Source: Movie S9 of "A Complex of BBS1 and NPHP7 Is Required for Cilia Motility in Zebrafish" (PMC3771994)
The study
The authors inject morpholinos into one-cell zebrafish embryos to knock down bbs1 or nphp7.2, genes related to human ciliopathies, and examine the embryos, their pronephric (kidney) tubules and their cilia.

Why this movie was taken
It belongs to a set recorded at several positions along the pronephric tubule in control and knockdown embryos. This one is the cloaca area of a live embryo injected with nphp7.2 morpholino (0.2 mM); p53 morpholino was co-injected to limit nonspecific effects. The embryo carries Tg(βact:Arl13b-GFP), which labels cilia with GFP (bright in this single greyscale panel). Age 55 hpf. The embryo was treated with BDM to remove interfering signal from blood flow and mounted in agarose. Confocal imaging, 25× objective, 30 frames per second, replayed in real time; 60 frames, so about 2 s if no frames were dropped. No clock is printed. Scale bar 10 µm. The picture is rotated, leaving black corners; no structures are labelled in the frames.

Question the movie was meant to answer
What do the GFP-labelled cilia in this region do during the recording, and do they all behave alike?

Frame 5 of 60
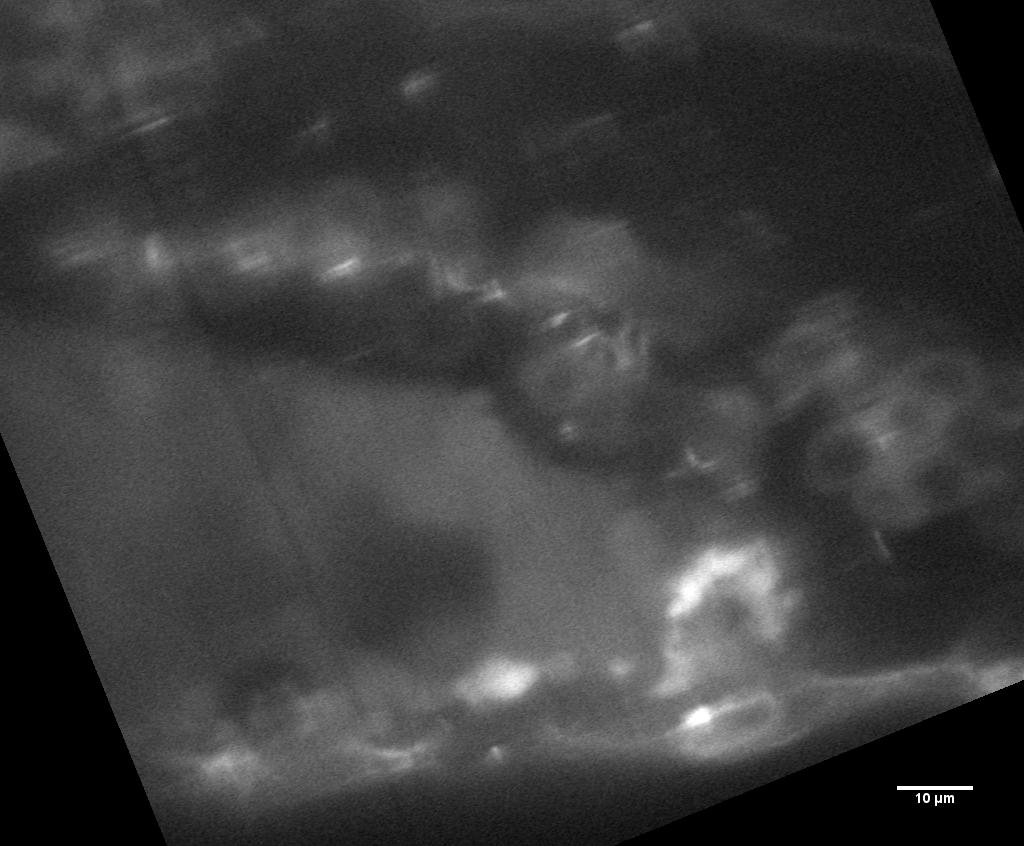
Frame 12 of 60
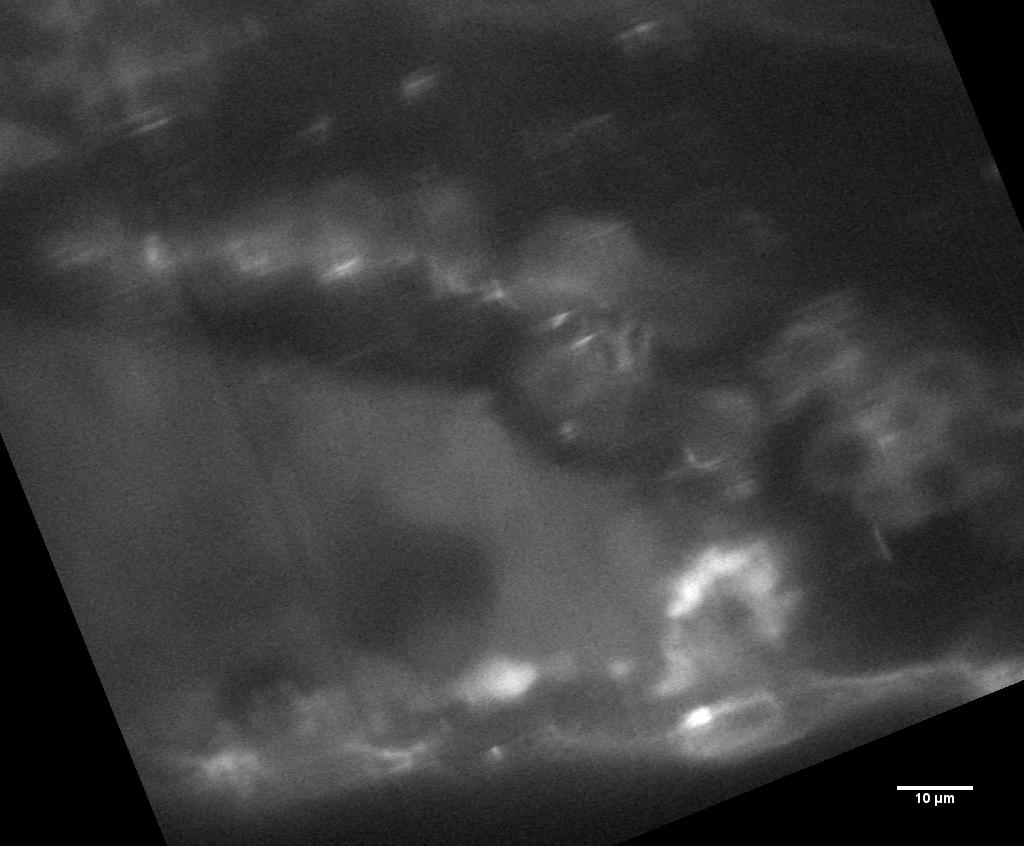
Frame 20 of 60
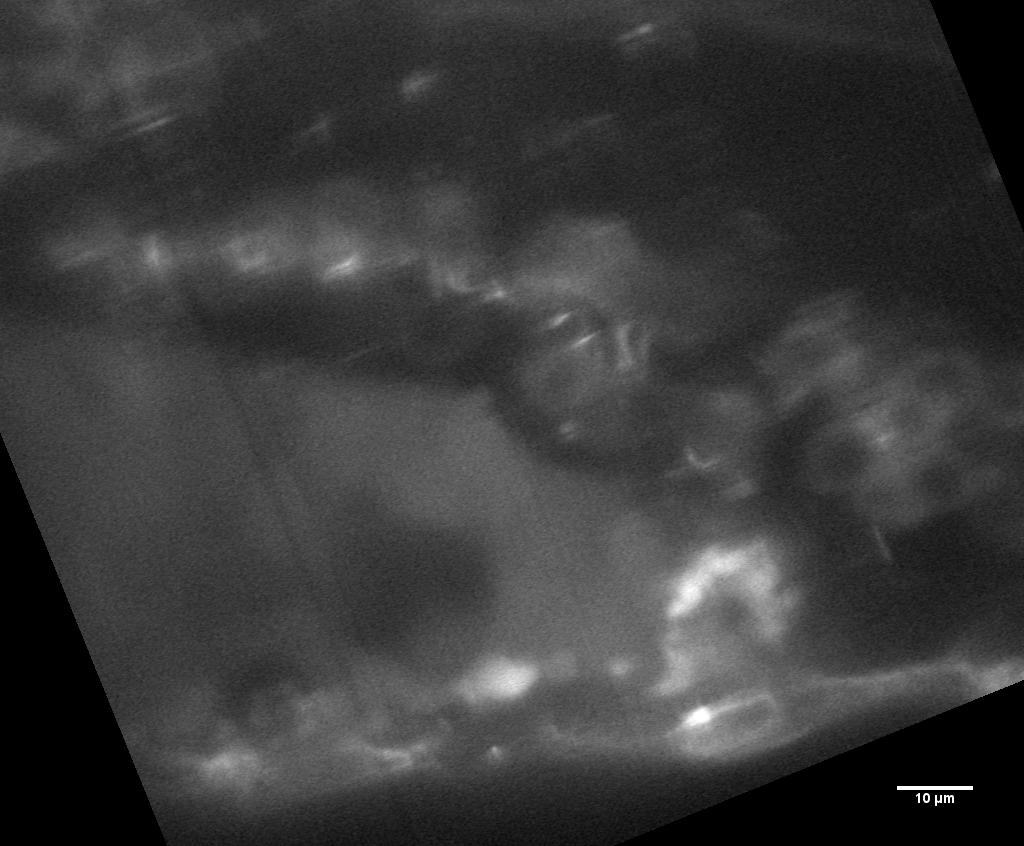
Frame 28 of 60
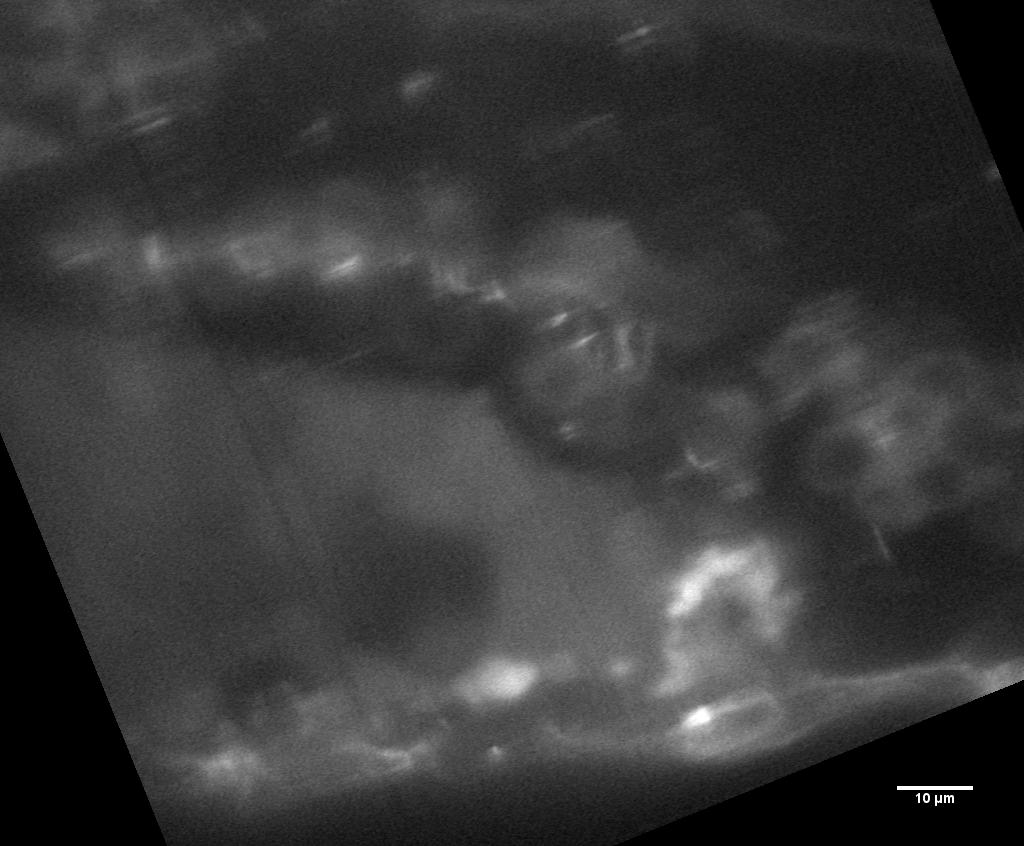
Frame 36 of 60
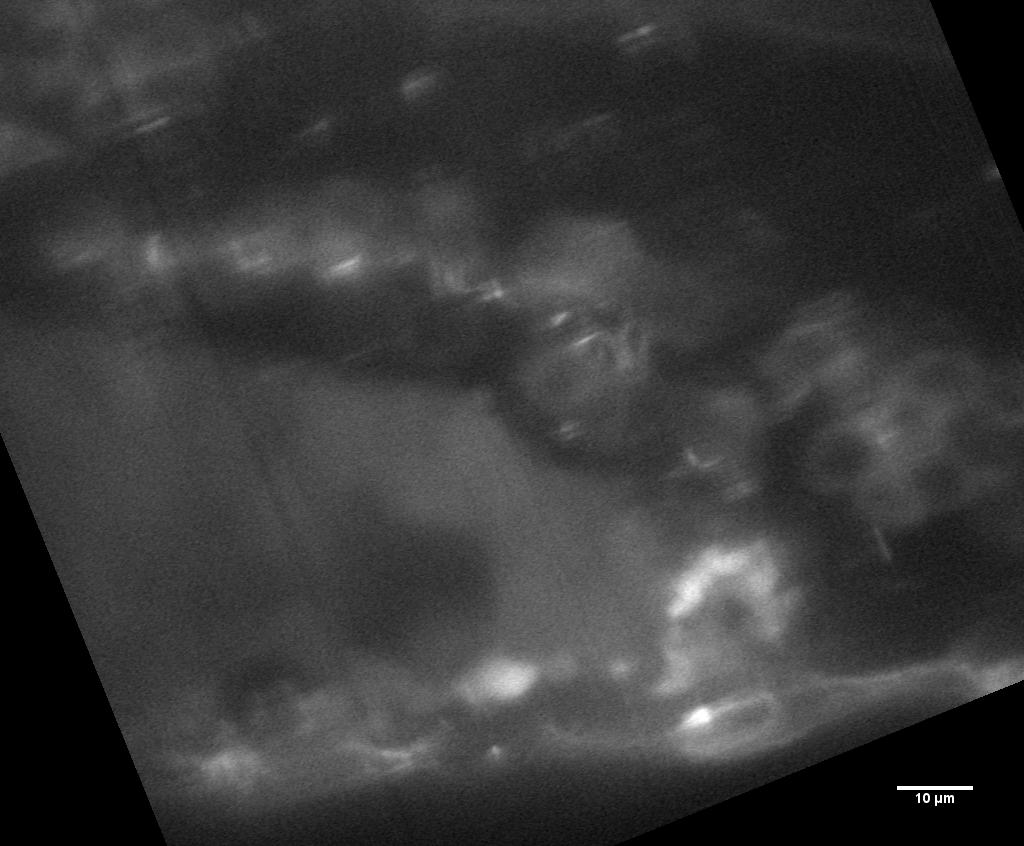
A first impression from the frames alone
The cilium seems to switch between two preferred positions, with irregular dwell times. My frame-by-frame notes record mostly two poses, an upright bundle and a splay toward the nearer short rod. Changes often take one 33 ms step, partial openings are few, and holds range from one frame to about 0.6 s. A freely running beat sampled at random phases should give many intermediate poses. This pattern instead suggests two semi-stable bends with rapid transitions, for example a cilium stuck at the switch between opposing dynein sets. If the exposure fills most of each frame, the clear poses also argue against a whole beat in every frame, because that would blur the cilium. Exposure time is not given, and nphp7.2 knockdown, BDM or a normal intermittent beat could each be the cause.

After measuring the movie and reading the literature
One cilium rests, then flicks sideways irregularly
In one fish embryo with nphp7.2 knocked down, one kidney-duct cilium is seen mostly in one upright position and at irregular moments at varying sideways angles, which looks like a stop-and-go beat but does not show that it switches between two fixed positions.

Two things must be said first. The movie is one embryo at 30 frames per second, and the finding is one cilium out of eight moving spots measured, so beat frequency, mechanism and cause are untested.

At the bend toward the cloaca, one arm of a small upright bundle moves while another stays put. The uneven use of poses is real. An angular kymograph places about 40 of 60 frames in a tight upright peak, 16 to the left, two clearly between and two to the right. One upright hold lasts 19 frames, about 0.63 s, at noise level and longer than shuffled frames give (p=0.002).

The second pose is not one position. Leftward angles run from -29 to -46 degrees, well above the 1-2 degree jitter of the quiet stretch, and frames 35-36, 39-40 and 4-5-6 catch the arm part way. Only frames 11-15 hold one leftward angle. Small deflections are hidden by the static neighbour, which makes the upright state look tidier than it is.

Some measurements go against a simple rest-and-flick reading. Only 0.16 of frames fall in the middle of the movement range, less than in any of 12 control traces (0.24-0.62). A memoryless two-state switch reaches a 19-frame hold in 5% of simulations. A beat drifting around 15 Hz meets the same coarse criteria in 8-16% of simulations, though other frequencies reach 2% or less. The constant-frequency test finds nothing here (p=0.28), but it recognises only six of the 12 control traces, so it is weak evidence (all).

The first reader's argument from sharpness fails. The microscope belongs to the Zeiss LIVE family, a slit scanner, so a cilium is probably swept within a few milliseconds, and control cilia that change pose every frame remain sharp. A two-humped histogram is not proof of two stable bends either: two periodic control spots in S15 are bimodal.

Intermittent beating remains the best account, at about 60%. A drifting beat and true two-state switching stay possible. None of five other movies shows the full pattern, though single features recur in S3, S15 and S22.

The paper reports greatly reduced and abnormal beating in these morphants without measuring it, and its EM shows dynein arms present. Irregular cilia are a recognised class in zebrafish motility mutants. What is added is a description of one cilium's poses and dwells. Recording this bend at several hundred frames per second, with and without BDM, would decide.

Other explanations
1) Two semi-stable bends (dynein switch-point arrest), about 13%. For: lowest mid-range fraction (0.16 against 0.24-0.62 in 12 control traces), five-frame open hold, 19-frame hold compatible at the 5% level with memoryless switching. Against: broad second pose, a third direction, transitions unresolved. EM shows dynein arms present (Fig. 7I), which does not decide it.
2) Continuous beat with drifting frequency, about 18%. For: simulated beats near 15 Hz (half the frame rate) with slow drift meet the same criteria (hold of 19 or more, open fraction, number of openings) in 8-16% of runs; other centre frequencies (10, 20-30 Hz) reach 2% or less. Against: needs that special frequency, and true frequency is unknown.
3) Overlap and focus loss exaggerating two states: surely contributes, about 6% as sole cause.
4) Sample or heart motion, under 3%: S6 has a shared 2.6 Hz signal, whereas correlation of the S9 target with 7 other spots is -0.22 to 0.13 in six; one, at (882,436), reaches 0.32, which is against full independence.
The absence-of-blur argument fails: Zeiss LIVE Duo, LSM 5 LIVE is a slit scanner. Inference: the cilium is swept in a few ms, and control cilia in S3 and S15 change pose every frame yet stay crisp.

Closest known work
PMC3771994 (source, opened): same movie, general statement of reduced and abnormal beating; no dwell or pose analysis.
PMC6008050 (opened in passages), the nearest other paper: zebrafish PIH-gene mutants, Kupffer's vesicle cilia classed by kymograph as rotating, irregular or immotile. Same kind of irregular motility; different organ and genes. Left as new: the pose and dwell description of one pronephric cilium in an nphp7.2 morphant.
PMC6249098 (opened in passages): review of the switch-point model; theory only.
PMC3630194 (opened in passages): LSM 5 LIVE is a slit scanner; method only.
PMC5608511 (abstract only): immotile left-right organizer cilia that have dynein arms; different phenomenon.
Eight short searches returned nothing on BDM and cilia or on two-pose pronephric cilia; that does not prove absence.

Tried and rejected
Sharpness as evidence against a full beat per frame: rejected. Bimodality alone as proof of bistability: rejected, 2 control spots in S15 are bimodal and periodic, although the target has fewer mid-range frames than any of 12 control traces. Constant-frequency on/off fit: finds nothing in the target but detects only 6 of 12 control traces, so its silence counts for little. Drifting beat: not rejected near 15 Hz. Memoryless switching: 5%, not firmly rejected. Noise correlation as a test of scan direction: uninformative. Other S9 spots: 4 of 8, target included, have long low holds (p<0.05, uncorrected); the other three have broad mid-range traces and are not the same pattern.

